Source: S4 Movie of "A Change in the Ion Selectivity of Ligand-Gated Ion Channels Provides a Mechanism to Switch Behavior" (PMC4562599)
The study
The authors work on the escape response of the nematode Caenorhabditis elegans to touch. LGC-55 is a tyramine-gated chloride channel found in neck muscles, some head motor neurons (RMD, SMD) and the AVB premotor interneurons. They altered its pore so that it passes cations instead of anions, put it back into worms under the native lgc-55 promoter, and tested behaviour.

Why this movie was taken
It shows one transgenic animal carrying the altered channel (LGC-55 cation-II) given a gentle touch to the anterior half of the body; a companion movie shows a wild-type animal. Single panel, transmitted-light grey-scale view of a dark worm on an agar plate; pale winding lines are presumably tracks on the agar. There is no fluorescent marker. Behavioural tests used young adults at about 22 °C. The touch tool (an eyelash in a related assay), frame rate, playback speed and scale are not stated for this movie. Many of the file's frames are repeats (378 frames, about 109 distinct). The view may shift if the plate or camera is moved.

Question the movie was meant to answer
How do the head and body of this animal move before and after a gentle anterior touch?

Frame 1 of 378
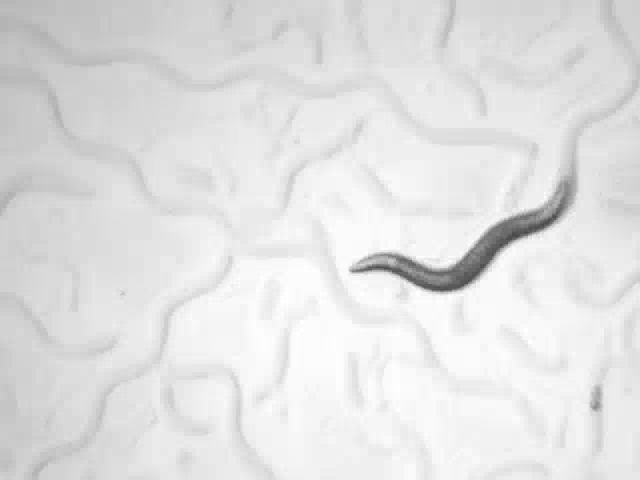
This young adult worm is an undulating tube whose dorsal and ventral body-wall muscles contract in alternation, driven by motor neurons, to pass bends along the body. AVB premotor interneurons promote forward crawling, while RMD and SMD motor neurons and neck muscles swing the head from side to side.

From other work, gentle anterior touch excites the ALM and AVM touch neurons, which shift drive from AVB toward the backing interneurons AVD and AVA. The RIM motor neurons then release tyramine. LGC-55 normally answers with chloride current, quieting AVB and relaxing the neck so that head swings stop during reversal. In this animal the altered channel passes cations, so tyramine should excite those same cells. The touch tests whether inverting the sign of this synapse changes head and body movement, while the touch neurons themselves should be unaffected.

No touch tool is in view, and the body holds smooth alternating bends, as in ordinary crawling, with the front gently curved. The paler, tapered end is probably the head, because the pharynx region is more translucent than the gut, and a groove in the agar leads away from the opposite end, suggesting the worm arrived head-first. One frame cannot establish its motion, but the posture suggests a working locomotor circuit before stimulation.

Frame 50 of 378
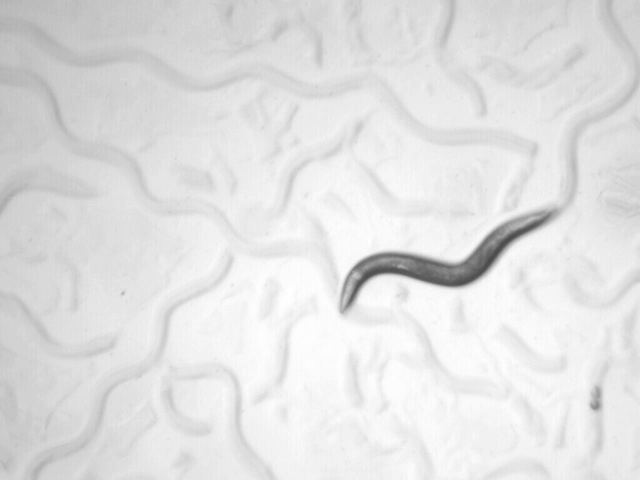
The worm is crawling forward. Its pale end leads into fresh agar while the opposite, pointed end slides out of its groove, confirming that the pale end is the head. The agar marks stay put, so the displacement is the animal's own.

The first part of the interval shows almost no movement. Because the file repeats frames, this may not be a real pause. The head then bends sharply to one side and extends in that direction, and the curve deepens behind it as the neck advances. The mid-body bend stays nearly fixed on the agar as the body slides through it, meaning that the bend passes tailward along the animal. Neck muscles on one side are probably contracting, under RMD and SMD control, while AVB supports forward drive through the B-type motor neurons.

No tool is visible and no reversal occurs, so tyramine release is probably low and the altered channel mostly closed. This is the baseline: forward crawling with active head bending looks intact.

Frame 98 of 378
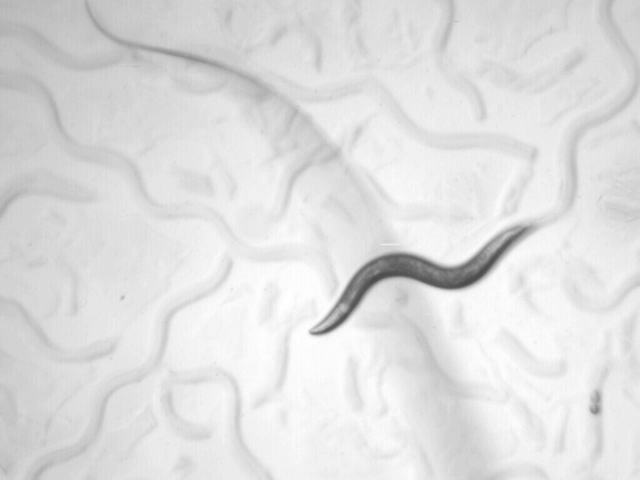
The worm keeps crawling forward, and the touch reflex has not visibly engaged. Its head and neck open out of the earlier sharp bend, and the nose curls toward the opposite side, straightens, then curls again while the body advances. Dorsal and ventral head and neck muscles are probably trading activity under RMD and SMD drive, superimposing small nose swings on the crawling wave. The tail continues along the path laid down by the body, so AVB and B-type motor neurons are probably still dominant.

A flexible, tapered hair, probably the touch tool, first appears ahead of the nose and then crosses the anterior body. Its shaft is out of focus and the skin beneath shows no clear indentation, so it is probably above the worm, and contact cannot be confirmed. The absence of reversal suggests that ALM and AVM have not yet triggered the backing circuit. These head swings are therefore still baseline behaviour, not evidence of the altered LGC-55 response.

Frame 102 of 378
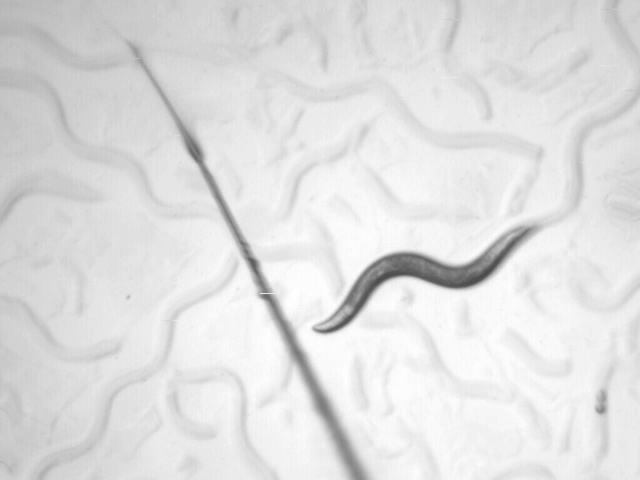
The worm has not switched to backing: its body bends and tail hold their places on the agar once the small shift of the whole view is discounted. Only the nose changes, edging slightly forward and curling a little further toward one side. This is probably a small, local change in the balance between dorsal and ventral head muscles, of the kind already seen during forward crawling.

The hair now lies ahead of the nose instead of across the anterior body. It leaves no visible dent or recoil in the worm, so a touch during this sweep remains unproven. If ALM and AVM were stimulated, their signal has not yet produced a visible backward body wave through AVD and AVA. The interval is very short and includes repeated frames, so this lack of reversal does not show a failed reflex. Nor does the nose curl reveal tyramine acting through the altered LGC-55.

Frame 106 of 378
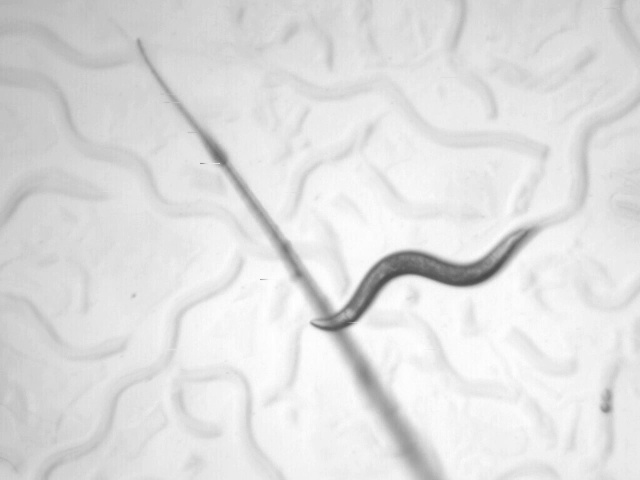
The worm is still in its forward state. Once the shift of the whole view is discounted, the body bends hold their places on the agar while the nose and tail tip move slightly headward, as expected if the body is sliding along its own wave. The nose also curls further toward the side it was already bending to, probably as RMD- and SMD-driven head muscles on that side shorten more.

The hair has swept back and now crosses the head just behind the nose. The skin shows no clear dent and the shaft is blurred, so contact is possible but unproven. This is far forward for a classic ALM/AVM touch. In other work, contact at the nose itself also recruits ASH, FLP and OLQ, so these neurons could contribute if the hair is pressing here.

With no backward body wave yet, the extra curl is best read as continued baseline head bending, not tyramine exciting neck muscle through the altered LGC-55.

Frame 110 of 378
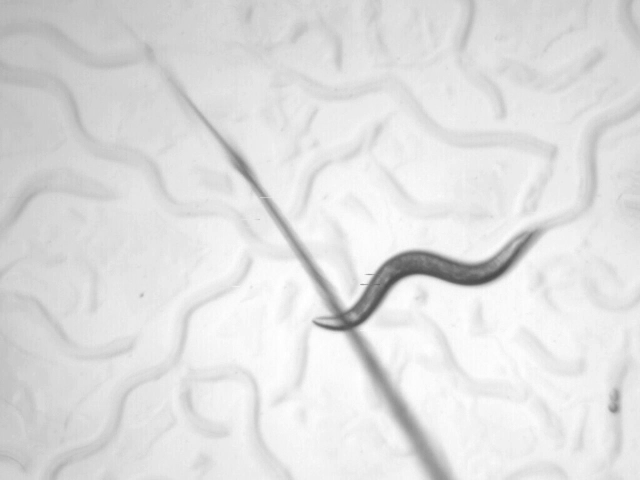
The worm is still crawling forward. After discounting the sideways shift of the view, the two main body bends stay fixed on the agar while the nose pushes ahead and the tail tip slips headward. The body is therefore still sliding along its own wave, as expected if AVB and the B-type motor neurons remain dominant. The nose keeps its earlier curvature as it extends, with no abrupt withdrawal or new head swing.

The hair now crosses slightly farther back, near the rear of the pale pharyngeal region, partly because the head has advanced beneath it. Its shaft looks sharper beside the head, so it is probably closer to the worm's plane, but no dent or kink proves contact. In other work, ALM and AVM processes run forward through this region, so gentle pressure here could excite them, making the classic anterior-touch pathway more plausible than before.

With no backward wave yet, there is still no visible evidence of AVA-driven reversal or of tyramine acting through the altered LGC-55.

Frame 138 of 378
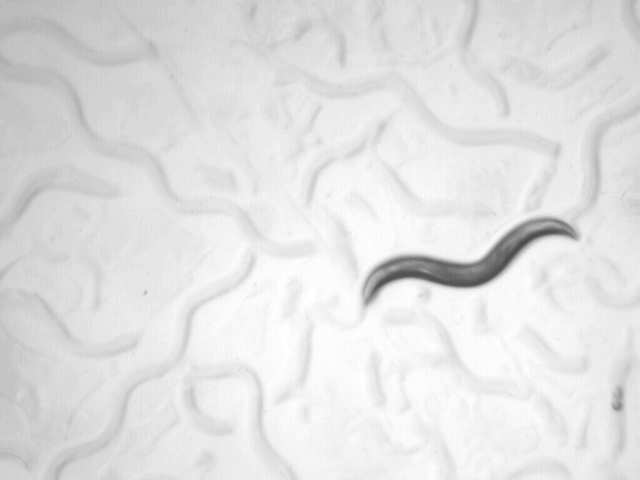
The touch has triggered escape: the worm has switched from forward crawling to fast backing. While the hair lies across the body at the rear of the pharyngeal region, its shaft is in focus at the worm's level, so contact is now likely. Forward slip dies away and the nose keeps curling. As the hair lifts off, the nose withdraws along its own path, leaving its curved groove empty ahead. The mid-body bends nearly hold their places on the agar as the body slides tailward, and the leading tail leaves its old track and makes a new bend.

ALM and AVM have therefore probably excited AVD and AVA, which drive A-type motor neurons. The touch-to-backing route works in this animal, as expected if its touch neurons are unaffected.

RIM is probably now releasing tyramine, which should excite AVB and the neck rather than quiet them. The head, from nose to the back of the pharynx, is about a tenth shorter than before touch, and the whole body about 5% shorter. Neck muscles contracting on both sides through the altered channel would do this, although a nose tip fading as it slides back through its groove could exaggerate the loss. No clear side-to-side head swing has appeared.

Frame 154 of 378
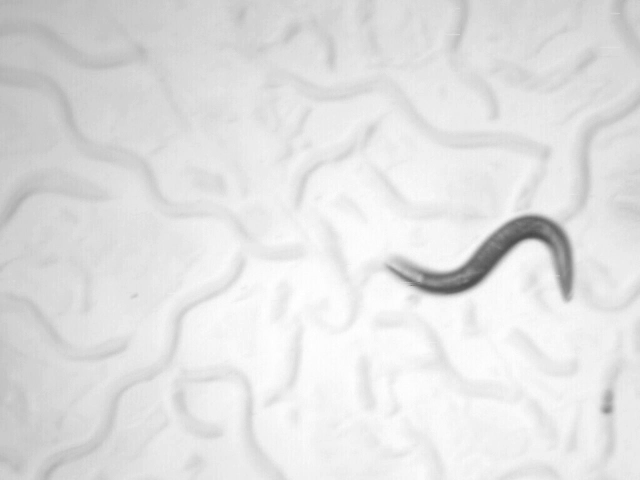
The worm sustains its escape, still backing, so any tyramine-driven excitation of AVB has not yet overridden reversal drive, probably from AVA and the A-type motor neurons. The two main body bends stay almost fixed on the agar as the body slides tailward through them, so the bends move toward the head along the animal. The tail keeps lengthening into fresh agar and curls well away from its old track, as expected when posterior muscles on one side lead the backward wave.

The head unbends from its hook into a nearly straight line and retraces the body's path, leaving an empty groove ahead. No side-to-side swings appear. Normal reversals also suppress these swings, so their absence alone does not separate neck relaxation from opposing neck muscles contracting together through the altered LGC-55. Head length helps more: the head stays about 15% shorter than before touch. In the companion movies, light-evoked tyramine release leaves the wild-type neck long and tapered but makes the neck of animals with the altered channel short and blunt. Co-contraction is therefore the likelier reading here, with the caution that the nose tip is pale and partly out of focus.

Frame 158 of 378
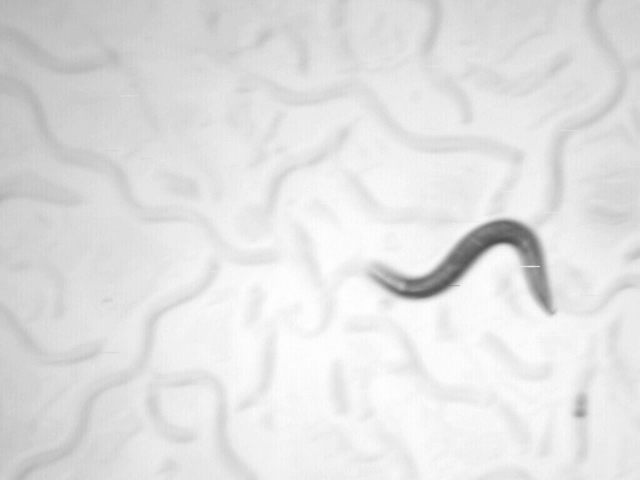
The worm is still backing, so reversal drive, probably from AVA through the A-type motor neurons, continues to outweigh any tyramine-driven excitation of AVB. Once the shift of the whole view is discounted, the nose withdraws along its groove and the tail tip advances, while the two main bends hold their places on the agar.

The new event is at the leading tail. Its rear segment swings from pointing almost straight along the existing curve to angling outward. Posterior muscles on the side that had been shortening are probably relaxing as the opposite side takes over, starting the next half-cycle of the backward wave. The tip also nears an older groove, which could help steer it. Dorsal-ventral alternation therefore looks intact at the tail.

The head follows smoothly, with no side-to-side swing. It still appears short, as expected if both sides of the neck remain contracted, but its blurred tip prevents a closer judgement.

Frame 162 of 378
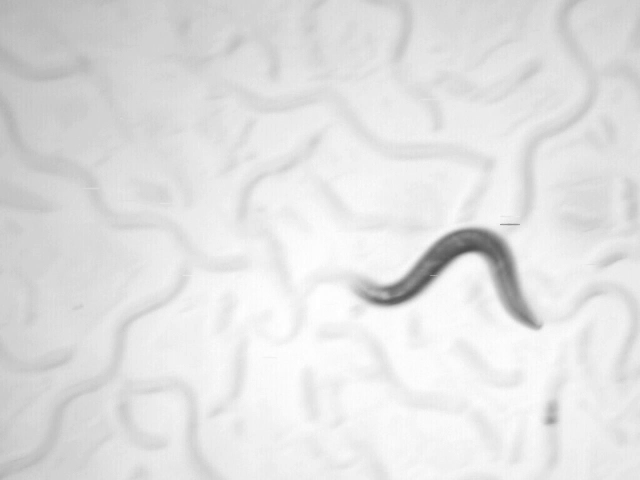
The worm is still backing, and its tail has now formed a new bend of opposite sign. With the shift of the whole view discounted, the two main bends stay nearly fixed on the agar while the nose withdraws along its groove and the tail tip pushes outward. The rear segment, almost straight before, now curves away from the large bend ahead of it. This strengthens the earlier reading of a half-cycle switch: posterior muscles on the previously relaxed side are probably shortening under A-type motor neuron drive, with opposite muscles relaxing through GABAergic D-type inhibition. The tip also points toward the older groove, which may contribute to steering.

Reversal drive, probably from AVA, therefore still generates a new backward bend, even if tyramine is exciting AVB through the altered LGC-55. The head trails along the body's path without a clear swing; its blurred tip makes small nose movements or shortening hard to judge.

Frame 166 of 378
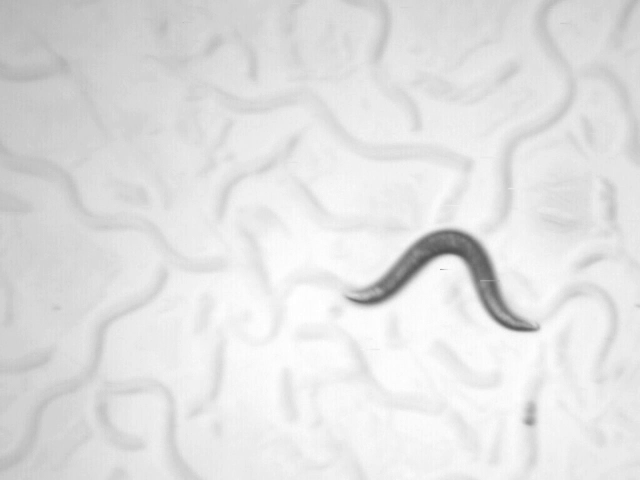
The worm is still backing, and its new tail bend has deepened. With the shift of the whole view discounted, the two main bends stay fixed on the agar, the nose withdraws along its groove, and the tail tip advances by a similar amount. The rear segment now sweeps into a rounded curve, so the posterior muscles that had begun to shorten are probably contracting further, under AVA and A-type motor neuron drive. The tip has reached the near end of the older groove, which may be guiding it.

The head is sharper than before and still more than a tenth shorter than it was before touch, so its shortness is not only blur. It makes no side-to-side swing as it follows the body's path. Balanced contraction of dorsal and ventral neck muscles, as expected if tyramine opens the altered LGC-55 there, would shorten the head without bending it. A matching effect on AVB, if present, is still too weak to stop the backing. The tail now looks translucent too, so paleness alone was a weak guide to the head; the continuous track still supports that identification.

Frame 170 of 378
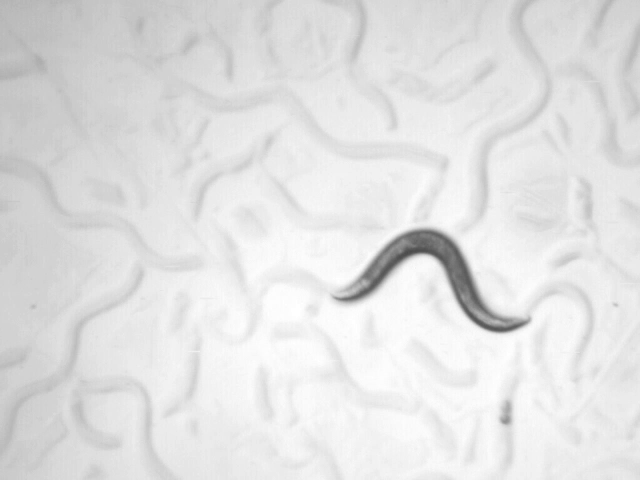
The worm is still backing, and its tail now leads out of the newest bend. With the shift of the whole view discounted, the bend crests hold their places on the agar while the nose withdraws along its groove and the tail tip moves away from the head. The rear segment, nearly flat at its tip before, now turns upward along the same curve. Posterior muscles on the inner side of this bend are therefore probably still shortening under A-type motor neuron drive, as the body slides through a bend that now lies slightly farther forward along it. The tip is lining up with the mouth of the older groove, so passive steering by the agar could add to this turn.

The head follows its old path without a visible side-to-side swing. It remains slightly shorter than before touch but has lengthened a little since the previous frame, so any tyramine-driven contraction of the neck may be starting to ease. Reversal drive still dominates, so excitation of AVB through the altered LGC-55 has not visibly interrupted it.

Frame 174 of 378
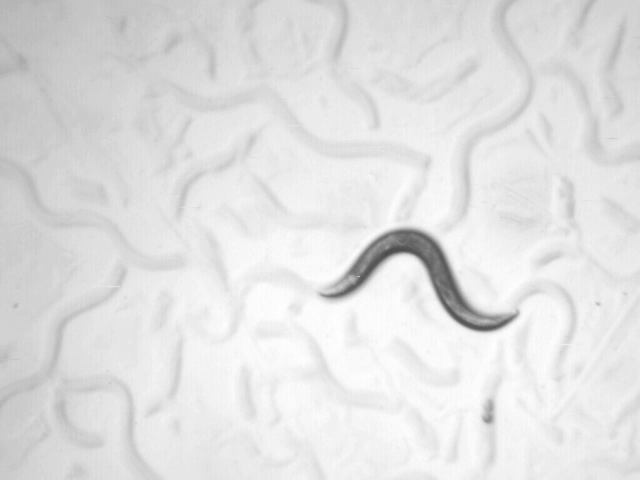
The worm is still backing but has slowed sharply: the body slides less than half as far in this interval as in each of the preceding ones. Once the shift of the whole view is discounted, its two main bends hold their places on the agar while the nose withdraws a little and the tail tip travels further out. The tail continues the same turn and its tip now reaches the mouth of the older groove. Posterior muscles on the inner side of this bend are probably still shortening under A-type motor neuron drive, though the groove's edge could also be deflecting the tip.

The head slides back along its old path in a shallow curve, with no distinct side-to-side swing, and is close to its length before touch again. Reversal drive, probably from AVA, still outweighs forward drive but is weakening. Tyramine exciting AVB through the altered LGC-55 could be cutting the reversal short, as could an ordinary fading of the touch response.

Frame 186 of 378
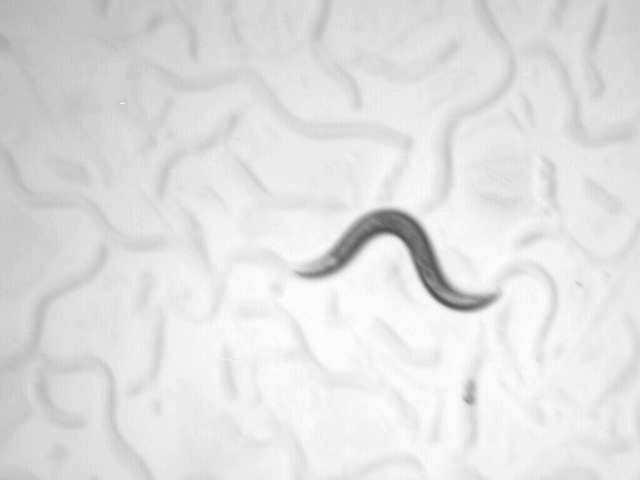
The worm has stopped backing, abruptly, after sliding about 0.6 of a body length. With the shift of the whole view discounted, its body bends hold their places and the tail tip stays at the mouth of the older groove. The nose edges forward into the groove it had vacated while the rear of the pharyngeal region barely advances, so the head is lengthening and uncurling rather than the whole body crawling ahead.

Reversal drive from AVA and the A-type motor neurons has probably fallen without forward drive taking over. In the companion movie, the wild-type animal backs about one and a half body lengths without a pause and goes straight into a deep turn, so this reversal is short and ends differently. Tyramine exciting AVB through the altered LGC-55 could cut it short, although one animal of each kind cannot prove this. The head's return to nearly its length before touch, just as backing ends, fits neck muscles relaxing as tyramine fades. No side-to-side swing and no deep turning bend has appeared.

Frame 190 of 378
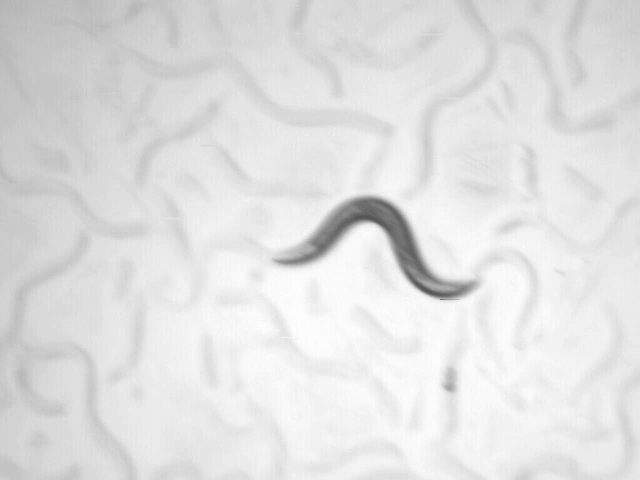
The worm is paused between backing and forward crawling. Against the agar tracks, both main bends, the rear of the pharyngeal region and the tail tip at the groove mouth hold their places. The view itself shifts, so this is not just a repeated frame, though the interval is brief. The nose does not advance clearly, and the slight flattening of the head curve is within the blur.

On agar a worm has almost no inertia, so it stops as soon as bends stop travelling along its body. AVA/A-type and AVB/B-type drives are therefore probably near balance, while muscle tone and the groove hold the posture. Tyramine exciting AVB through the altered LGC-55 while AVA stays active could create such a standoff, but wild-type worms can also pause when changing direction. The head makes no swing and keeps the length it regained as backing ended, so there is no sign of strong neck contraction now.

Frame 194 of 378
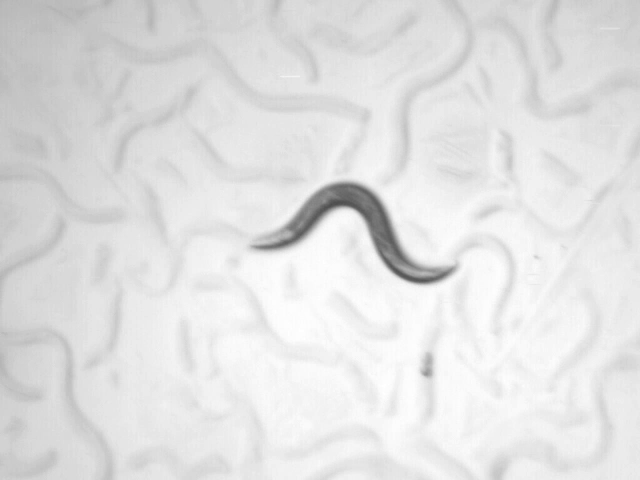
The worm is still paused between backing and any forward crawl. Once the shift of the whole view is discounted, both body bends, the rear of the pharyngeal region and the tail tip at the groove mouth all hold their places, so no bend is travelling along the body in either direction. The nose may lie slightly flatter, but the difference is close to the blur of the previous frame and is not a head swing.

The held posture probably means that some dorsal and ventral muscle tone persists while neither AVA/A-type nor AVB/B-type drive wins. Tyramine acting through the altered LGC-55 could hold AVB partly active, but a normal pause between movements would look the same over so short an interval. A neck strongly stiffened by contraction is less likely, because the head has about the same length as before touch.

A faint straight line beyond the tail is probably a mark in the agar; it does not touch the worm, so no second stimulus is evident.

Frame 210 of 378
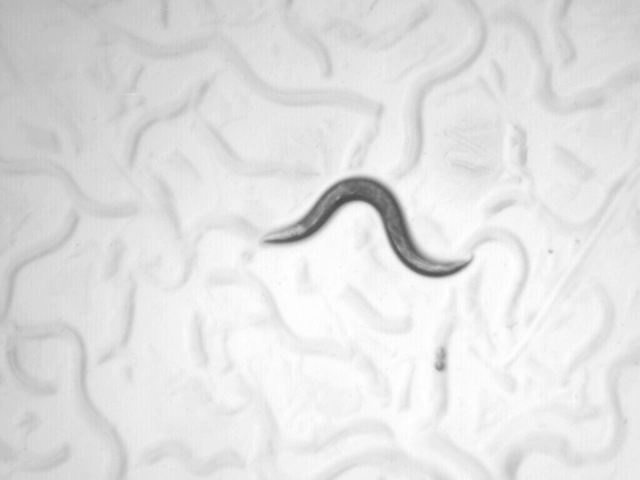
The worm is still paused. Measured against the agar tracks, the rear of the pharyngeal region and both body bends hold their places and the tail tip stays at the groove mouth. No bend is travelling along the body, so neither AVA/A-type nor AVB/B-type drive is producing locomotion.

The longer stillness makes the head more informative. Before the touch, the nose curled and straightened repeatedly; now the nose only uncurls slowly to one side, without foraging swings, although backing has stopped. RMD- and SMD-driven alternation is therefore probably still low. The head and body are longer than during backing and nearly as long as before touch, which argues against strong dorsal-ventral co-contraction of the neck at this stage. Residual tyramine could still hold AVB active against AVA, or weakly affect the head motor neurons, but an ordinary quiet pause remains possible.

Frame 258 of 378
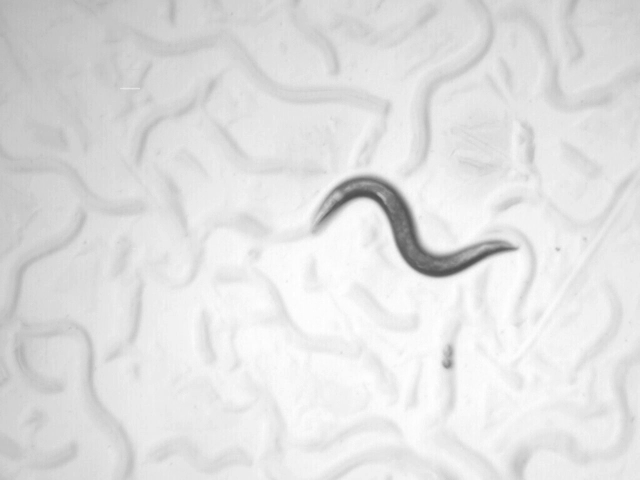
The worm resumes its escape by backing again, then stops, so the long pause interrupted the reversal rather than starting a forward run. After a further still period, the nose withdraws quickly along its groove, leaving it empty. The tail pushes outward by less than a sixth of a body length and the main bends barely move on the agar. The tail then flattens into an opposite bend that cuts inside the older groove, so muscle alternation, probably under A-type motor neuron drive, now explains its path better than the groove steering I suggested earlier.

No hair touches the worm, so AVA activity probably rose again from within the circuit. Stop-start backing could reflect tyramine exciting AVB through the altered LGC-55 while AVA pushes backward. The wild-type animal in the companion movie backs without a break, but spontaneous repeat reversals occur in wild type too.

The nose withdraws further than the tail advances because the animal shortens again: the head loses up to about a tenth of its length, then regains it while the body is still. Shortening that recurs with backing and fades afterwards fits neck muscles contracting in step with renewed tyramine release, although the nose tip is pale and slightly out of focus. The head makes no clear side swings in either phase.

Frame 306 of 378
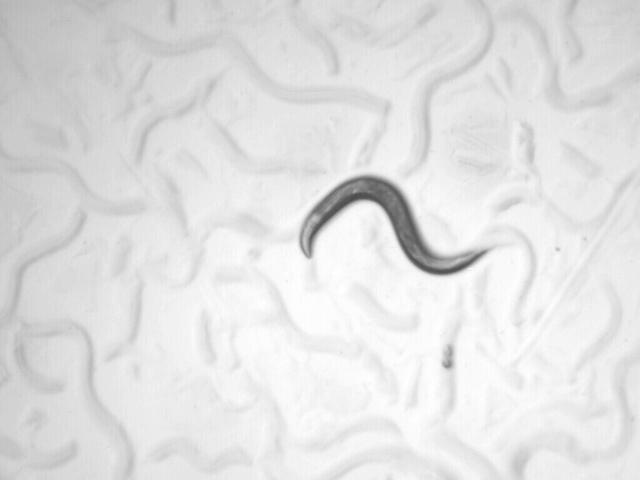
The worm has switched from backing to forward crawling, and its head has come back to life. While the tail is still nearly at rest, the nose curls to one side. It then swings out the opposite way along its vacated groove, straightens, and curls back to the first side, ending in a deeper bend that leaves the groove. Meanwhile the tail slips headward and empties its track, and the main bends hold their places on the agar.

AVB and B-type motor neurons have therefore probably regained control from AVA. The advance comes in steps, with the tail almost stationary between them while the nose keeps moving, so these stops are not just repeated frames. Head bending and body propulsion are partly separable here.

Alternating swings show that RMD, SMD and head muscles still work after the quiet phase. That quiet was reversible, consistent with tyramine fading, though it does not distinguish neck relaxation from co-contraction. The deepening neck bend could begin a turn or simply the next forward wave.

